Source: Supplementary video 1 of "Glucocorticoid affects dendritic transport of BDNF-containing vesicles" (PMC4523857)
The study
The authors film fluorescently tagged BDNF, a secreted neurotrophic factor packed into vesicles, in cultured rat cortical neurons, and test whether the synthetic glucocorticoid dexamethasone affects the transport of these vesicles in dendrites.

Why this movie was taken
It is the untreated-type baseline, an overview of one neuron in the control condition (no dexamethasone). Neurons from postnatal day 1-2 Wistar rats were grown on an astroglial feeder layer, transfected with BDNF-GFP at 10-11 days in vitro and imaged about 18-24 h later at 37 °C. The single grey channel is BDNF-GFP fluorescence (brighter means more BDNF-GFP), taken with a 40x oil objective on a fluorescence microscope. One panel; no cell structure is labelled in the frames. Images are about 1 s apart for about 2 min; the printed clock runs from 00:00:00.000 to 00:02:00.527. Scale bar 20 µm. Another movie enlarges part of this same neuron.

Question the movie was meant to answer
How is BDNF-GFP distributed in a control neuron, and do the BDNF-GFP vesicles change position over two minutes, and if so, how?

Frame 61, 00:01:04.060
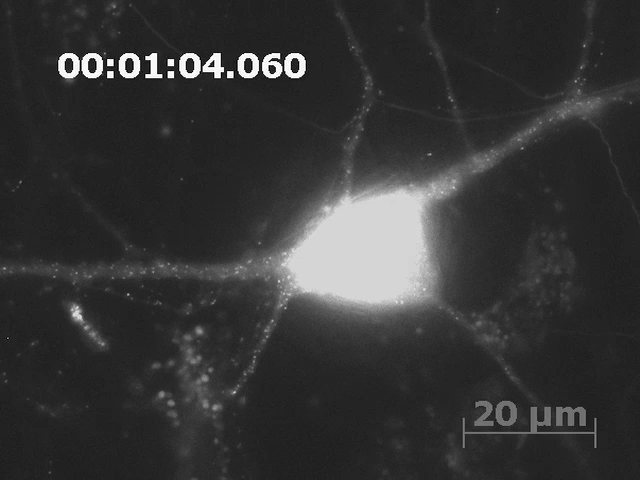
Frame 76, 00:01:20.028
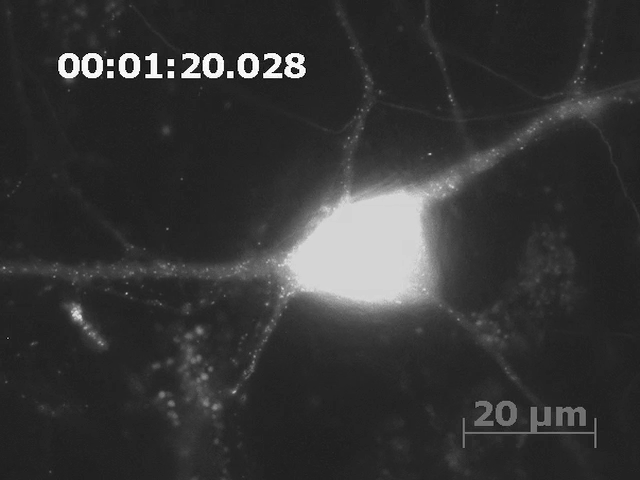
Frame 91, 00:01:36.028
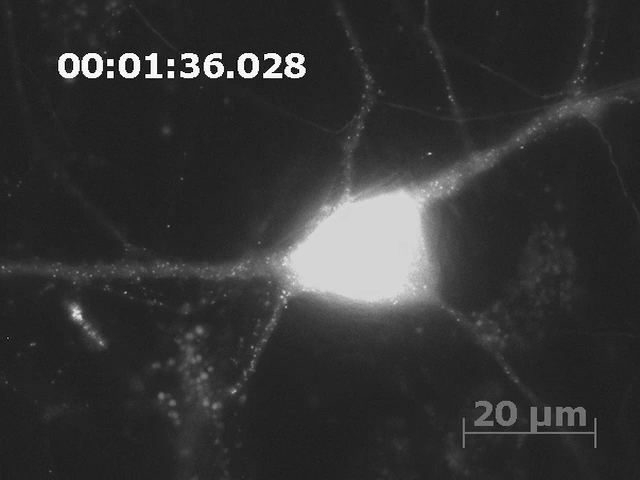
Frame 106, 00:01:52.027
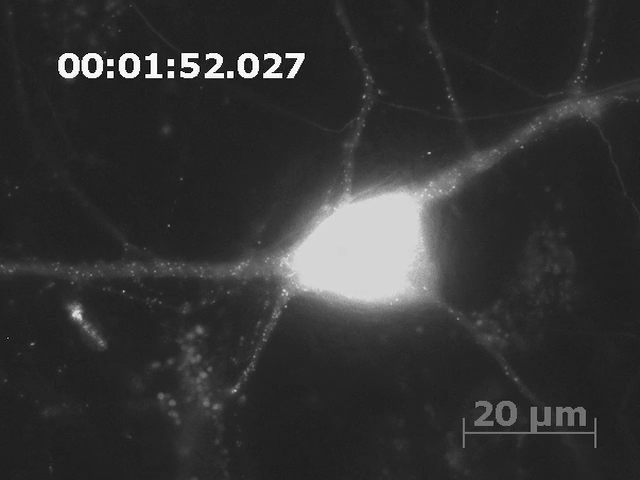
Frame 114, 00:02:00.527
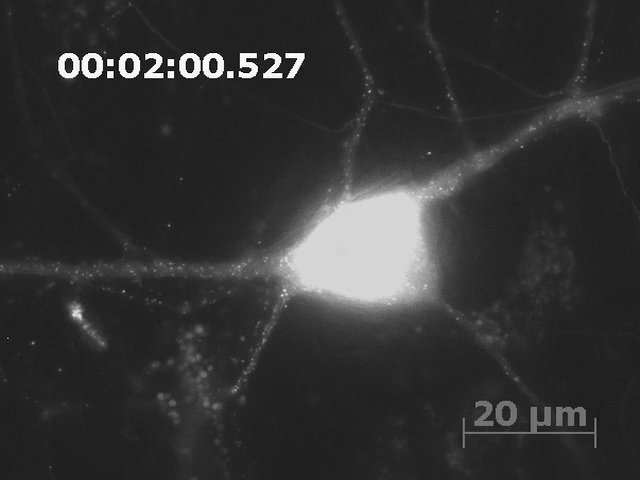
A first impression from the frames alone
A vesicle appears to overshoot a stopping place, reverse, and park there for the rest of the movie. The fast BDNF-GFP vesicle streaks through a point a few micrometres from the thick dendrite near 62 s. A punctum then sits about 2 µm beyond that point at 66-71 s, steps back about 1.5 µm, and parks within a few tenths of a micrometre of where another vesicle paused at 31-32 s. The dim vesicle also slows and merges there at 119-120 s. If the overshooting punctum is the fast vesicle, a return to a previously used position suggests local capture (a bouton, an actin-rich patch or a microtubule end) rather than random motor detachment. From other work, dense-core vesicles are known to be captured at boutons while passing. The identity link across 64-66 s is inference.

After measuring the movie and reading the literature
Apparent vesicle U-turn is probably two vesicles crossing
In the single event filmed, a vesicle that seemed to shoot past a spot, turn round and park there is more likely two vesicles passing each other where a thin neurite meets a dendrite: the fast one probably disappears into the dendrite, and a different, brighter, blurred one that was already there comes out and parks.

This is one event in one neurite, and the deciding test, seeing the fast vesicle inside the bright dendrite, could not be made. Within that limit the reported U-turn is probably a misread crossing.

The first reader saw a BDNF-GFP vesicle shoot past a spot on a thin neurite, reappear beyond it, step back and park. Positions and times are right. The kymograph shows V1 running outward, V2 running inward and passing the future parking spot at frame 59 without slowing, P appearing from frame 64 and parking, and dim V3 arriving as the movie ends.

The gap between V2 and P is not empty. A blurred object leaves the dendrite edge at frame 53-54 and waits at the junction in frames 57-60, before V2 arrives. Without temporal background subtraction it is still there, 2.1-2.4 MAD above baseline in each of the four frames, and the only comparable rise away from this event is V1's own passage. V2 meets it at 61-62, and an outward track continues through 65, sharpening as it enters focus.

Brightness favours two vesicles. P parked is 1.34-1.42 times V2 paused in focus, and 1.61-1.84 times V2 moving, across four apertures; fits agree (265 against about 415). The same fits keep V1 and V2 apart where they cross in focus. Summed flux falls from about 843 to 518, a loss of about one V2.

Evidence the other way: at the defocused positions nearest the junction the gap shrinks to 1.3-1.6 fold, P's flux rises as it sharpens, V1 suggests a 1.1-1.2 fold local brightness effect, and two measures place the flux loss one frame apart. Frames of one particle are not independent samples. I therefore put exchange at about 80%, with reversal and fusion about 10% each. That V2 enters the dendrite is inference.

The stopping place is a separate, untested question. P parks 0.16 µm from V1's two-frame pause and V3 ends beside P, but V2 did not stop there. Such a match among the later stops arises 16-33% of the time by chance. V3 may simply have met P. Nothing shows a bouton, actin patch or microtubule end.

The source paper, all five figures and Figs S1-S2 viewed, scores dendritic vesicles only and does not show this event. Shared axonal pause sites are established for synaptic precursor vesicles (PMC3103415), and two-way BDNF-GFP traffic in cortical axons is known (PMC1180452). Nothing new is left established; the case mainly warns against joining tracks across an out-of-focus gap.

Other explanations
1) V2 itself reverses and parks (first reader), about 10%. For: positions join smoothly at frames 61-64; defocus lowers flux. Against: paused, in-focus V2 is still 1.34-1.42 times dimmer than parked P. The local brightness effect gauged from V1 is about 1.1-1.2 fold, which narrows the gap but does not close it. The earlier blur and the flux loss are also unexplained.
2) V2 fuses or co-docks with the waiting vesicle and they leave together, about 10%. For: P is brighter than V2 and its excess (about 110-150) could be a dim partner. Against: the blur measures about 320-370 before the meeting, and summed flux falls by about one V2 afterwards.
3) A real shared stopping place (bouton, microtubule end, or P as obstacle): untested, independent of 1-2. Three vesicles stop or slow within about 0.4 µm (V1 for two frames, P, V3 in the last frames), while V2 passes without stopping. A uniform stop falls within 0.17 or 0.37 µm of one of V1's four slow points 4% or 8% of the time; any of five later stops, 16% or 33%.
4) Drift or splicing: excluded.

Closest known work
PMC3103415 (opened, passages read), nearest for shared stops: Piccolo-Bassoon and synaptic-vesicle transport vesicles pause sequentially or simultaneously at the same axonal sites, tested against simulated axons. Different cargo, and far larger samples.
PMC1180452 (opened, passages read), nearest for cargo and cells: BDNF-GFP in cortical neurons; axonal puncta run both ways (59% anterograde, 23% retrograde, 0.73 µm/s), and some dendritic puncta move out and return to the original point. I saw no reused park site in the passages read.
PMC4523857 (source, opened).
PMC13202839, PMC7873188 (abstract openings only, not opened): vesicle capture in a fly clock neuron; pausing at microtubule ends.
Left as new: nothing established; one possible shared stop of BDNF vesicles, within chance.

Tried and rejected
Aperture photometry locked onto dendritic puncta for V1 frames 25-30 and onto the static spot at (181,178) for V3, so it was replaced by Gaussian fits and a width-summed kymograph. Wide-box sums have SD about 110-150 per frame, so single-frame flux steps were not relied on. My first draft's statement of a clean one-frame loss at frame 63 was dropped because the wide box places it mainly one frame later. Following V2 into the dendrite and using Video 2 both failed.

